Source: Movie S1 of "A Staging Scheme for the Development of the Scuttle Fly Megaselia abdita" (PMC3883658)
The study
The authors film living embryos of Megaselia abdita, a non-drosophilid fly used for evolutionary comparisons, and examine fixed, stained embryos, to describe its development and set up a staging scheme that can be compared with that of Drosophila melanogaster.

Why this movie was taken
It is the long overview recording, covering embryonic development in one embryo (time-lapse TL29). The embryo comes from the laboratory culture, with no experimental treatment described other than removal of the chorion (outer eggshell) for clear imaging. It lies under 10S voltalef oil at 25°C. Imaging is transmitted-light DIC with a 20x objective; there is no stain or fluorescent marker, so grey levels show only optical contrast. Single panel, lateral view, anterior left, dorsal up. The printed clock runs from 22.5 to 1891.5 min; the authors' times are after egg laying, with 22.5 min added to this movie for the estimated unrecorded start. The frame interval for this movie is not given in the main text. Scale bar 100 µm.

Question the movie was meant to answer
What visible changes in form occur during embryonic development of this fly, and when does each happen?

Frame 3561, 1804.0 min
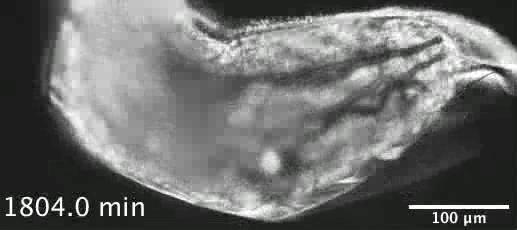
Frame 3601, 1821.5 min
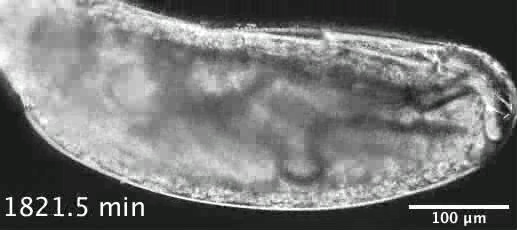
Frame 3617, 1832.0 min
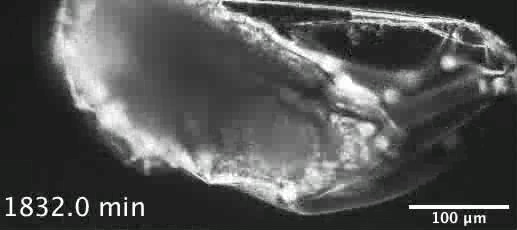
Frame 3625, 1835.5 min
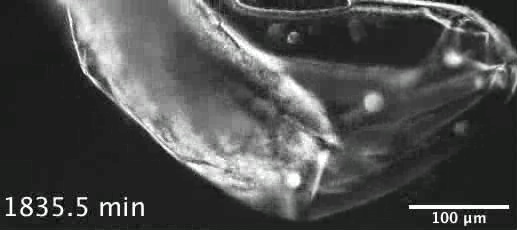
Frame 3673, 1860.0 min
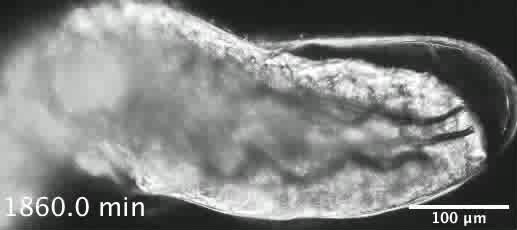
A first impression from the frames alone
Hatching by large reversible strokes, ending in a sustained withdrawal. The larva does not leave the shell in one push. Its tail sits far forward at 1832-1835.5 min, is back near the shell's posterior end at 1860 min, and is far forward again at 1891.5 min; the earlier notes record further full returns and a hold from 1877.5 min. Strands or sheets join tail and shell during withdrawal. Known: fly larvae crawl with body-wall peristaltic waves. Inference: hatching may work as a failed-anchor cycle in which each wave pulls the tail out, then relaxation or recoil of the attached sheets returns it until the front gains a hold or the sheets give way. Displayed times fall on 3.5-min steps, so the true stroke rate may be undersampled.

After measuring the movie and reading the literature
Hatching fly larva slips back into its shell
In one scuttle fly larva filmed under oil, the tail was drawn about half an egg length forward and slid back toward the rear of the opened shell three times in about 90 minutes, and the larva had still not left when the film ended.

The cause of these movements could not be tested: the head is out of view, images are 3.5 min apart, and there is one larva, under oil, with no comparison. What can be said is what the tail did.

A fly larva that opens its eggshell still has to drag its body out. This Megaselia larva did not do so within the film. The shell opens between 1800.5 and 1804 min. After half an hour of small shifts the tail is drawn about 270 µm forward, half an egg length, by 1846 min. It then returns three times: fully at 1856.5, partly at 1867, and nearly fully at 1874 min. It is forward in all five last images. Readings by eye and a brightness measure agree within 28 px in focused images, and fail to agree in the two defocused ones. The shell itself moves vertically by up to 48 px, but the gap between tail and shell opens and closes within the images, so the reversals are real.

The first report called the ending a sustained withdrawal. It is five images over 14 min at a depth reached before, with the tail still inside the shell. The report also suggested recoil of sheets joined to the tail. Sheets are there at several times, including faint ones at 1867 min that I first missed. But a strand is kinked just before the largest return, and at 1877.5-1884.5 min bright folds span the gap while the tail stays forward, 3 images of 3. My ridge test is too permissive to settle this, so recoil is weakly supported, not excluded.

The plainest account is inference: ordinary hatching strokes without a good front hold. The hind body looks folded when withdrawn and smooth when returned; a crude measure leans the same way but overlaps with earlier images. Active backing or re-extension fits nearly as well. Drosophila is reported to hatch by vigorous head movements and multiple peristaltic events, also in oil, and newly hatched Drosophila crawl with waves of about 1.4 s. If Megaselia is similar, some 150 waves could pass between two images, so three returns is a minimum.

The source paper gives a hatching time and one still, matching 1807.5 min; I found no description of the returns. Its 30:02 end of stage 17 falls at first opening here, nearly 90 min before the film ends with the larva still inside. The only other movie stops before hatching. Fast filming of many larvae with the head in view, on moist agar and under oil, would decide whether this is merely an effect of the mounting.

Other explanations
1. Recoil of sheets joined to the tail (first reader), about 0.12 as main cause. For: sheets join tail and crumpled shell lining at 1804-1811 and 1846-1849.5 min; at high gain, faint sheets also run from the lower tail rim towards the shell end at 1867 min, which I had called clean. Against: before return 1 (1846 min) one strand is kinked, about 136 px along its path for 113 px straight, from points placed by hand; before return 3 (1870.5 min) the ridge joined to the tail spans 155 of 228 px; at 1877.5-1884.5 min joined ridges span 215/218, 236/236 and 238/238 px yet the tail stays forward in 3 of 3. Before return 2 (1863.5 min) the image is defocused: untestable. The ridge test is permissive (bright ridges cover nearly all columns in most images), so it cannot rule tethers in or out.
2. Active backward crawling or active re-extension, about 0.18. For: full smooth extension to the shell end at 1856.5 min. Cannot be separated from slipping at this sampling.
3. Stage drift, splicing or focus, under 0.03. Against: no repeated images, tail moves relative to the shell in the same image. For: shell moves up to about 48 px vertically and two images are defocused.
4. A second larva entering the shell, under 0.02: none is seen.

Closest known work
Nearest: PMC10713690 (opened, passages read): Drosophila hatching by vigorous head movements and multiple complete peristaltic events, in halocarbon oil. Same: repeated body strokes at hatching. Left as new: in 1 Megaselia larva, 3 tail returns after the shell had opened, with no exit within about 88 min.
PMC3616270 (opened, passages): newly hatched Drosophila crawl almost only forward, wave 1.39 s; bears on undersampling.
PMC9199175 (opened, passages): piston model of crawling, third instar.
PMC3631234 (opened, passages): peristalsis is slow and immature before hatching.
PMC8950211 (opened, passages): diamondback moth hatching takes 0.2 h, no returns mentioned; different order, not filmed in oil.
PMC3883683 (opened, passages): Clogmia staging; no such hatching description in passages read.

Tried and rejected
Tail position by mask opening: failed, sheets and glow taken as tissue. Ridge test for tethers: too permissive to decide. 'Shell nearly fixed': dropped, the shell moves vertically by up to about 48 px. 'Tail rim clean at 1867 min': dropped, faint sheets seen at high gain; at 1874 min none is clear, but the gap is too narrow for the ridge test. Stroke period: cannot be had from 3.5-min images. Progress towards exit: none measured, forward limit x about 235-250 at 1846, 1870.5 and 1881-1884.5 min (and by eye in the defocused 1839 and 1863.5 min). Sheets as serosal cuticle or vitelline membrane: not decidable from DIC.

